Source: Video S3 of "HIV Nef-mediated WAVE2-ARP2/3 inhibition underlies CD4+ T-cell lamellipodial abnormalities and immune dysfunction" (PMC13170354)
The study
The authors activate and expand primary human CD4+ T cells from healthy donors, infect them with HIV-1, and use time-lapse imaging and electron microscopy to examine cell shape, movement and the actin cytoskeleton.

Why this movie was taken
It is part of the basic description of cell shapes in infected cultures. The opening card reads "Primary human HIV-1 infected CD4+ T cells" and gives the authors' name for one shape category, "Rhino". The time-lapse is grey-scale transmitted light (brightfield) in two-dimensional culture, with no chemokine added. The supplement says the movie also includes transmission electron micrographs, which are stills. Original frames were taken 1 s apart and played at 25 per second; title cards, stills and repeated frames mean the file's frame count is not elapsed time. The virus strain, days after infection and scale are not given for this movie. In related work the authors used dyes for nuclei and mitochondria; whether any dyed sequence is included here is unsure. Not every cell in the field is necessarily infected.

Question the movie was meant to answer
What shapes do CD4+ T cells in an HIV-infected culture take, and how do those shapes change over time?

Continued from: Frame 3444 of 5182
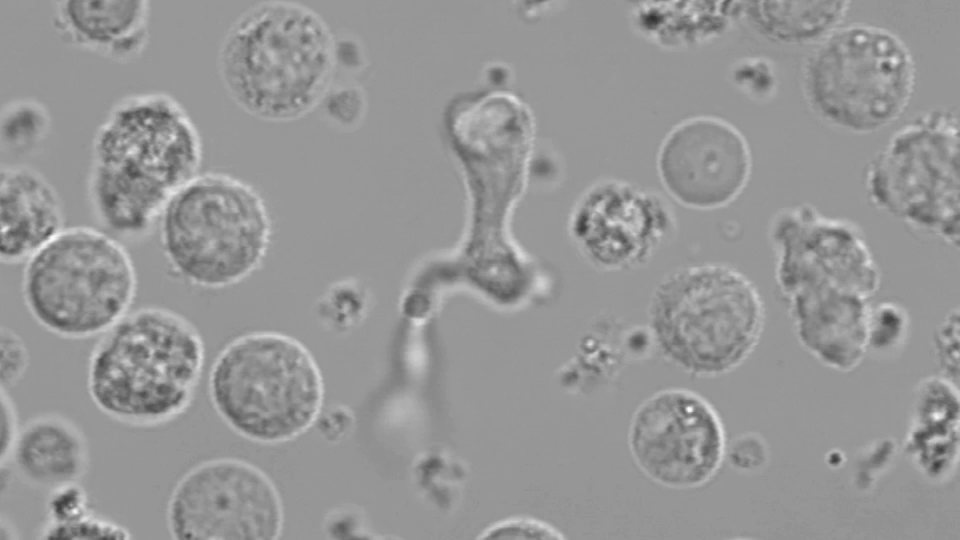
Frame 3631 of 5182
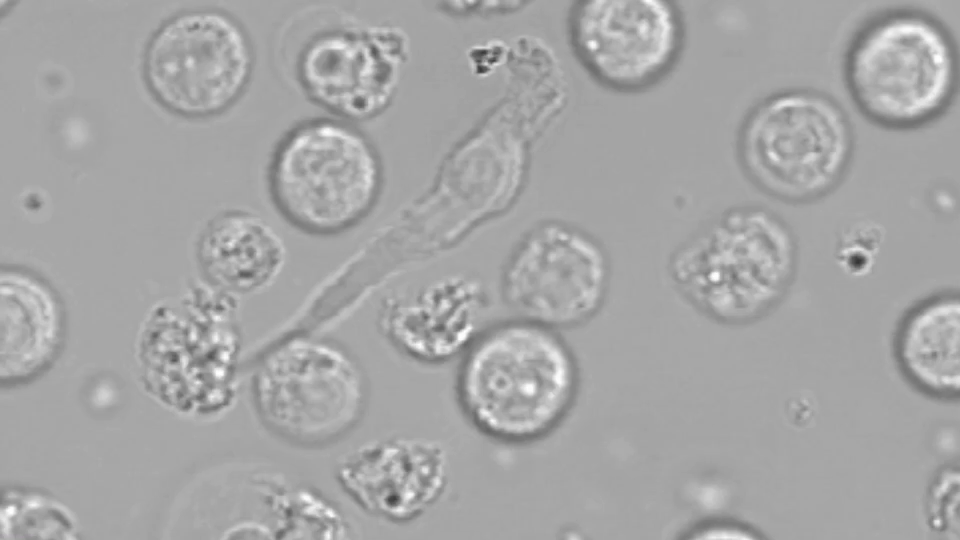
At the extreme, T cells form a joined structure far longer than one normal cell. In a crowded field, two slender arms and a short, bulb-ended limb meet at one hub; the arms together span about 60 µm by the scale bar, beside round cells of about 8 µm. Over about five minutes the bulb swings through depth across the hub and reappears on its opposite side, while the arms bend at the hub and keep most of their length. The joint is therefore flexible but holds. This could be one many-ended cell, a fused cell or several joined cells; nuclei are not resolved. The hub shifts with its round neighbours, so drift probably carries it.

A short cell nearby alternates between broad and rod-like outlines, with thin processes appearing at either end. Cortical remodelling fits, though rotation contributes.

In a closer view of another cell from this field, an elongated body about four round-cell diameters long holds a probable nucleus between a ruffled, granular end and a smooth taper. Its faintness suggests it is thin. The taper passes between neighbours, but contact or viral transfer cannot be inferred.

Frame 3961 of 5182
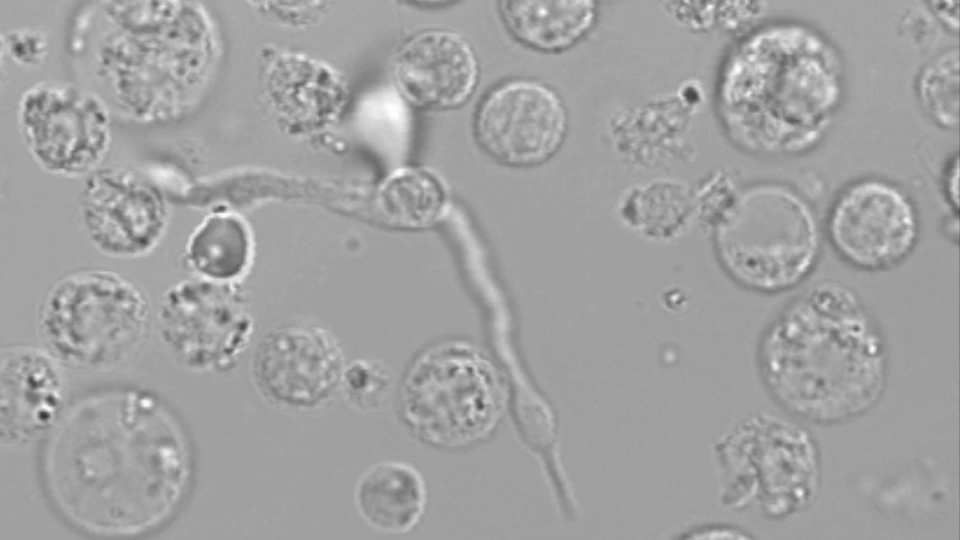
Elongated bodies can meet at one hub and stay joined while each remodels. The previous T cell first narrows behind its granular end, pinching it into a knob, while its central outline lengthens within the body; later the waist partly refills. A contractile actomyosin ring or band could squeeze that waist reversibly, and division is not shown.

The film then replays the 60 µm structure at higher magnification, so this is the same three-limbed object and not a second example. The bulb leaves focus, crosses the hub and reappears on its opposite side, while the granular hub compacts into a rounded body. The long arms bend and swell locally without detaching, and one folds sharply near its end.

Oval outlines in the swellings could be nuclei, suggesting several horned cells attached by their rears, or a syncytium. In other studies, uropods are rich in adhesion molecules [PMC3619129] and can carry HIV Gag [PMC2965768]. One many-armed cell remains possible, since neither membranes nor nuclei are resolved at the hub.

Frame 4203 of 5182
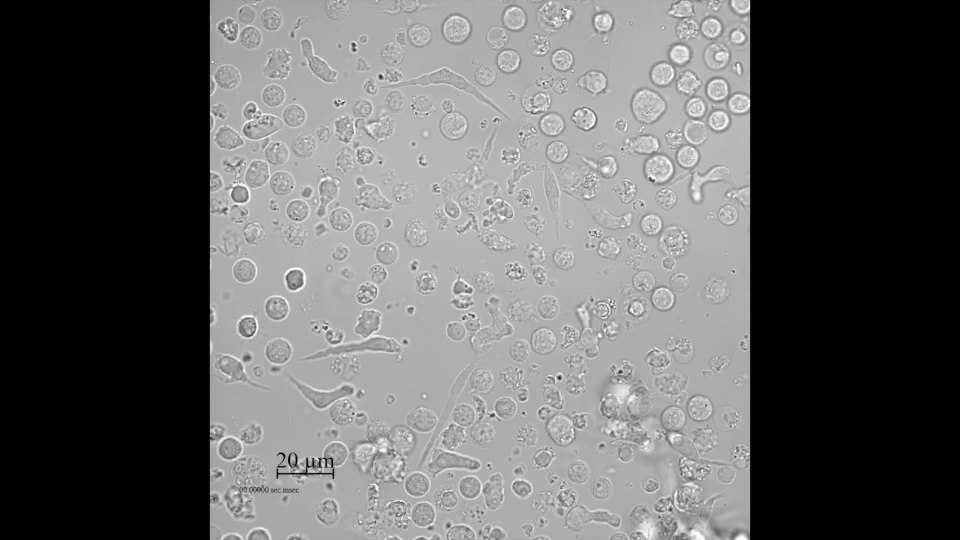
A horn can broaden into a ruffled sheet. In a closer view of a cell from the new crowded field, a long taper opens at its tip into a thin, angular veil drawn to a fine thread; the veil then widens back along the process until the front is broad and folded, while the opposite knob stays small. Over about two minutes the cell shortens from about 42 to 23 µm. The veil is in focus, so tilting alone cannot explain it: branched-actin spreading at the front with contraction behind fits, and a horn that becomes lamella-like supports the authors' view that it is a front structure.

In another close view, one cell draws in: its granular-tipped process becomes shorter and curved, cutting length from about five round-cell diameters to under four. Beside it, two slender arms meeting at a knobbed hub open toward a straighter line without losing their arms, so a flexible joint recurs in a second structure. Some rounded cells barely move while others drift, so displacement is not evidence of crawling.

The last wide field, at clock zero, holds spindles and tapered cells up to about 45 µm, pointing many ways among mostly round cells of 9 µm and dying ones. A compact three-armed cell keeps open the idea of several processes on one cell.

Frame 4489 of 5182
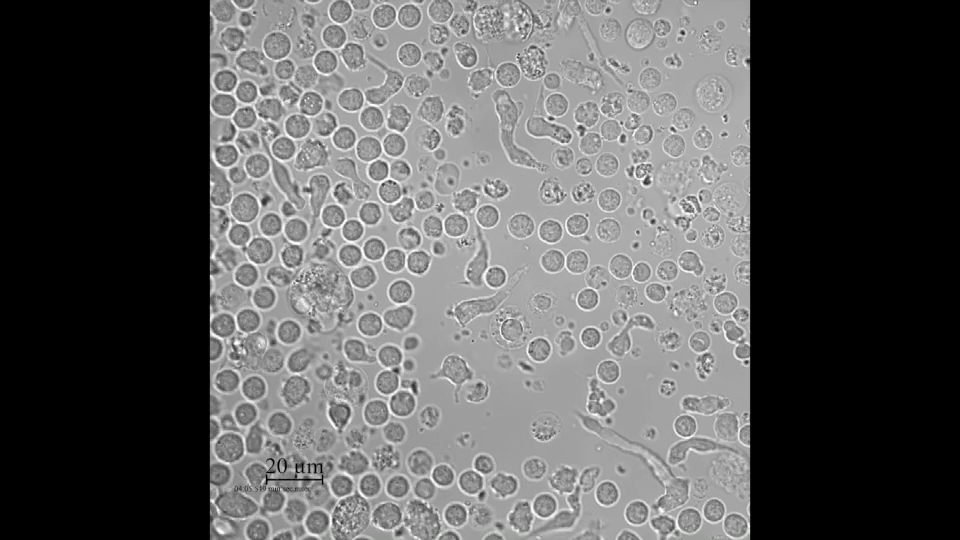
Neighbouring T cells in the same medium regulate their processes independently. One bent cell keeps about 30 µm for the first two and a quarter minutes on the clock, then draws its arm in to a body of about 16 µm by 3 min 40 s; a fine tail is visible again near five minutes. Beside it, a cell of about 35 µm bends and kinks but stays long. Cortical contraction within the first cell therefore explains its shortening better than a shared change in flow, though tilting could add to it, and the returning tail may have extended anew or swung back into focus.

In a new field, a cell of about 45 µm, with a broad ruffled end, stays extended for about four minutes, while a shorter cell bends into an L and then partly opens again. Another cell goes from rounded to several-pointed within two minutes, probably through local actin assembly. Tightly packed neighbours mostly stay round, so crowding alone does not induce horns.

A granular, vacuolated body about 23 µm wide among them barely changes. It could be a syncytium, a dying giant cell or an aggregate, since nuclei are unresolved.

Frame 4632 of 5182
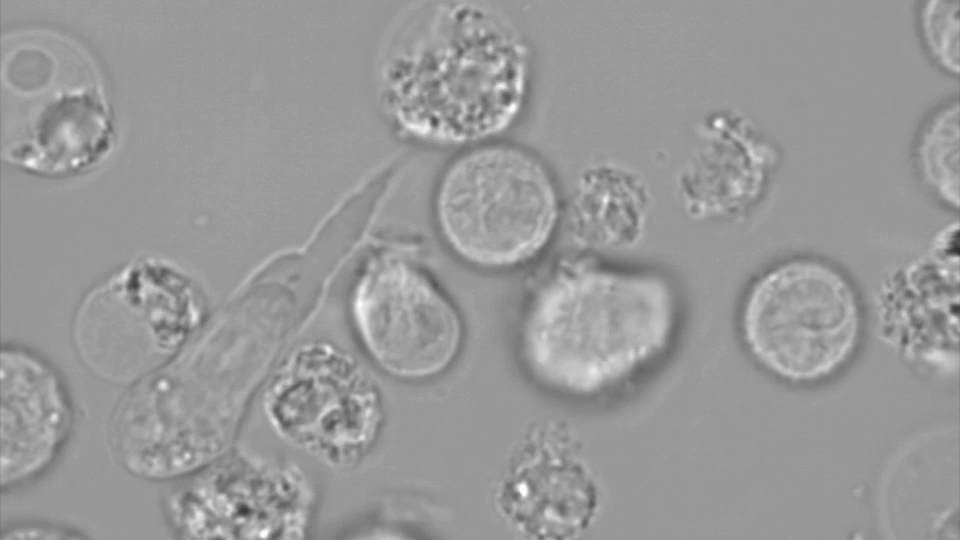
A horned T cell remodels its process while the tip stays beside a granular, probably dead cell. Early on, a pinched neck separates a rounded, probably nuclear body front from the process. The process narrows almost to a line, then opens into an organelle-poor cone with kinked edges. Cytoplasm may refill a slack, thinly supported tube, or a flattened process may turn edge-on and back. Granules stay at the rear, behind the probable nucleus, matching the dyed cells.

The body straightens and swings away, and total length grows from about three to three and a half round-cell diameters. Since several neighbours shift past while the tip hardly does, it is probably attached; a tether is more plausible here than in the earlier cell, but viral transfer cannot be inferred.

Nearby, a pear-shaped cell raises a blunt projection, bends it, then draws most of it in, so short protrusions turn over faster than this horn. A large irregular neighbour briefly shows fine filopodium-like projections.

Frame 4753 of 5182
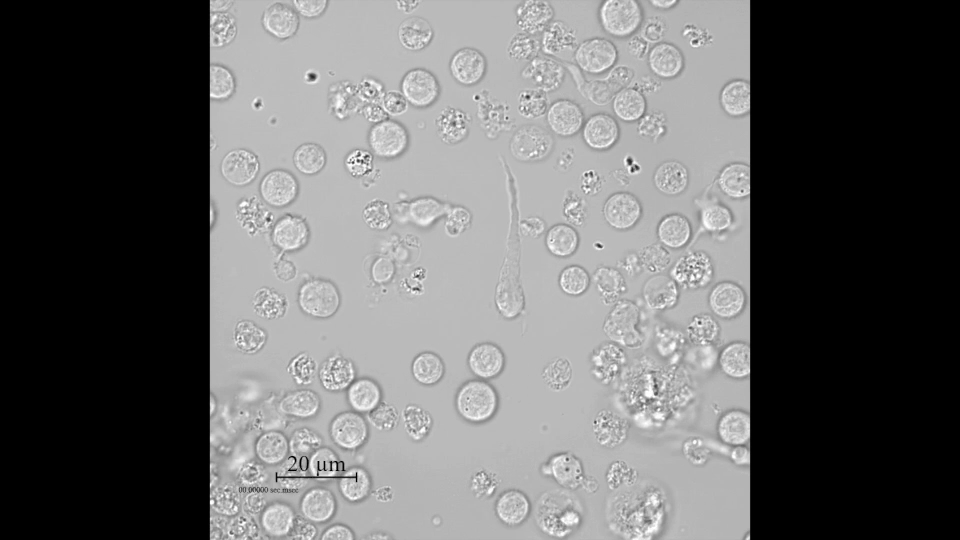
Two-armed structures recur in a new field, so a shared flexible hub is a repeated feature of this culture. The hub appears as a granular, lobed knob and compacts to a round one, while the arms close from roughly a right angle to a sharper V, each keeping about three round-cell diameters. One arm swells midway and tapers outward; the other ends in a bulb. If the bulb is a cell body, that cell joins by its process, so my rear-to-rear adhesion idea cannot cover every case; one two-ended or fused cell remains possible.

Nearby, two round T cells raise small projections, one a ruffled bud, the other a thin tail, probably by local actin assembly, showing that polarization can begin from a round state.

In close-up, another cell's body stays sharply bent at the horn's base while the horn persists. The last field, at clock zero, shows a tapered cell about 40 µm long among mostly round cells of 9–10 µm.

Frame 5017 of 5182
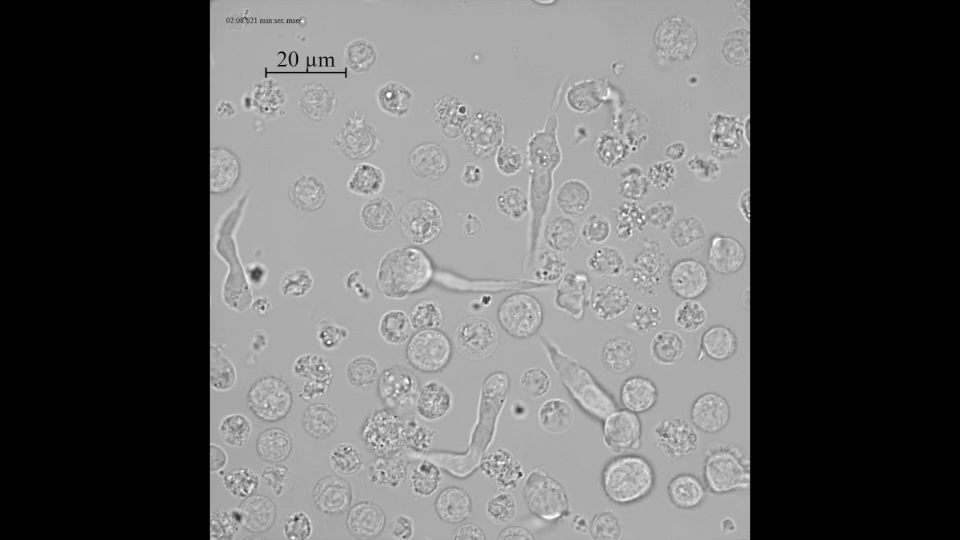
A single horned T cell can fold into a two-limbed shape, so some of the two-armed structures seen earlier may be one bent cell. The tapered cell of about 40 µm curls its process into a hook with a knobbed end, broadens, then appears as a rod of roughly 20 µm as the far part blurs beside its neighbours. Folding through depth hides some length, so true retraction is uncertain. It also shifts past a granular cell that stays put, probably carried by flow.

In the final field, several cells reach 40–45 µm, pointing different ways. One, with a body about 14 µm wide, goes from pear-shaped to rounder behind a sharp neck while its slender process persists, probably as cortical tension gathers cytoplasm into the body. It could be a blast or syncytium; nuclei are unresolved. Another opens from a club into a longer L, by extending or by coming into focus. A spindle cell stays pressed against a round one, either two cells adhering or one cell with a bulb.

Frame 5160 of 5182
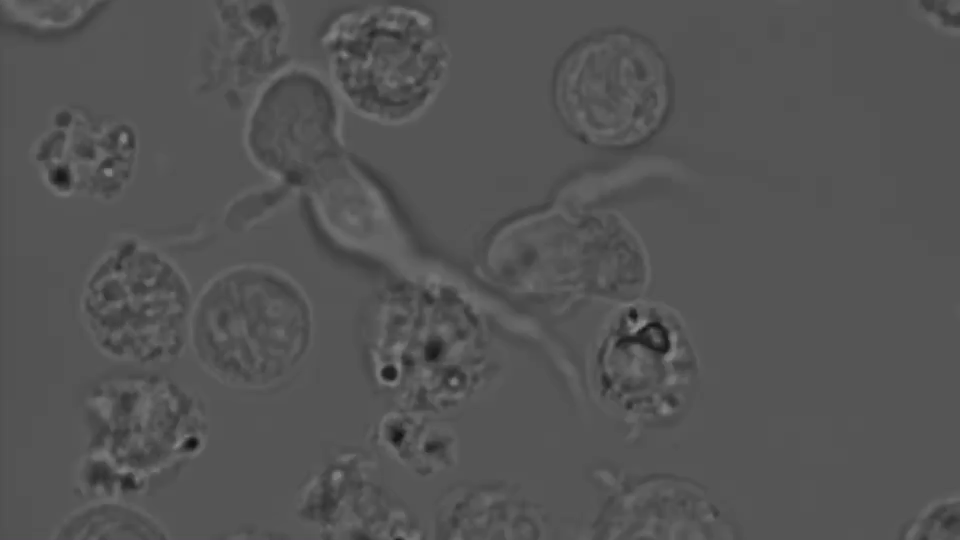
In this last close view, one elongated T-cell structure redistributes its contents without changing length. It keeps a span of nearly four round-cell diameters while a kinked body first straightens into a rod, then pinches behind its rounded end, leaving a bulb, a waist and an oval swelling, probably nuclear, ahead of the long taper. Tightening of an actomyosin band would fit. A thin side process stays rooted at that waist, swings from beside the bulb to the opposite direction and later carries a small swelling. The sharp edge there suggests the bulb could be a second cell adhering by its base, though one branched cell remains possible.

A lobed, blebbed neighbour rounds into a smoother body and shows a slender process that sweeps through an arc and in and out of focus. It probably extended or unfolded a horn, but its true growth cannot be measured. Nearby round cells drift while a granular, dying cell stays put. The movie thus ends with long processes that are durable yet pliable, and infection still unmarked.

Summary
Most T cells in this culture stay round (about 8–10 µm) or look granular and dying, while a minority polarize into a body with a long process. In dyed cells (frames 573–2080), the body holds the nucleus, often at the neck, with most mitochondria opposite. The process is largely organelle-free. Electron micrographs (by frames 2080–2388) show continuous, sparse cytoplasm and fine tip extensions, consistent with a thin actin cortex, though actin was not labelled.

Horns bend, swing and redistribute their thickness while often keeping their length (frames 573–1431, 2542–2751). They are not always permanent: one cell shortened from about 31 to 17 µm in about 80 s (by frame 2542), another from about 30 to 16 µm in under a minute and a half while its neighbour stayed long (by frame 4489), and a third horn opened into a broad ruffled sheet over about two minutes (by frame 4203). New projections arise from round cells (by frame 4753), and a horned cell can carry a second process at its other pole (by frame 3444). Blebs come and go at one bulb-ended pole (frame 3444). Actomyosin contraction and local actin assembly are probable drivers. Flow carries many cells, dyed ones included, so migration is uncertain.

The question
The movie answers this partly. Cells are round, pear-shaped, rod-like, spindle-shaped, horned or two- or three-armed, with long forms commonly 25–45 µm (frames 3048, 4203) and one three-limbed structure about 60 µm (frames 3631, 3961). Body and horn organization is clearest in frames 1431, 2080 and 2388. Over minutes, horns often persist while flexing (frames 1222, 2751), but some retract (frames 2542, 4489) or spread into a sheet (frame 4203), and rounder cells can gain projections (frames 4489, 4753). Full growth of a long horn from a round cell was never followed clearly. Clips show selected cells, and some close-ups replay a wide field, so frequency and lifetime cannot be measured. Without an infection marker or uninfected control here, HIV cannot be assigned as the cause. In the study's EGFP-reporter movie several long-process cells carry EGFP, which supports a link, although at least one long process there shows none.

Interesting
1. The widest part of a horn shifts along it (frame 2751), and its interior is sparse in micrographs (frame 2388). Rear or cortical contraction may inflate a fluid-filled tube. Confidence is moderate, since twisting and fixation could contribute. Test with live actin and volume dyes, tubulin labelling, and blebbistatin or Arp2/3 inhibition.

2. Slender arms meet at flexible hubs in at least three structures (one in frames 3631–3961, others by frames 4203 and 4753). These could be adhering cells, syncytia or single cells folded or branched. Confidence is high that the structures recur, low on their identity. Test by mixing cells carrying two membrane dyes, with nuclear dye and confocal imaging, and by blocking fusion or LFA-1.

3. In one dyed cell, the nucleus leaves the neck while the horn persists, and a small mitochondrial patch lies near the tip (frame 1431). Nuclear position may not be needed to maintain the horn, and trapped mitochondria might supply it locally. Confidence is moderate for the first, low for the second. Test with three-dimensional imaging and local mitochondrial inhibition, alongside an infection reporter and uninfected controls.

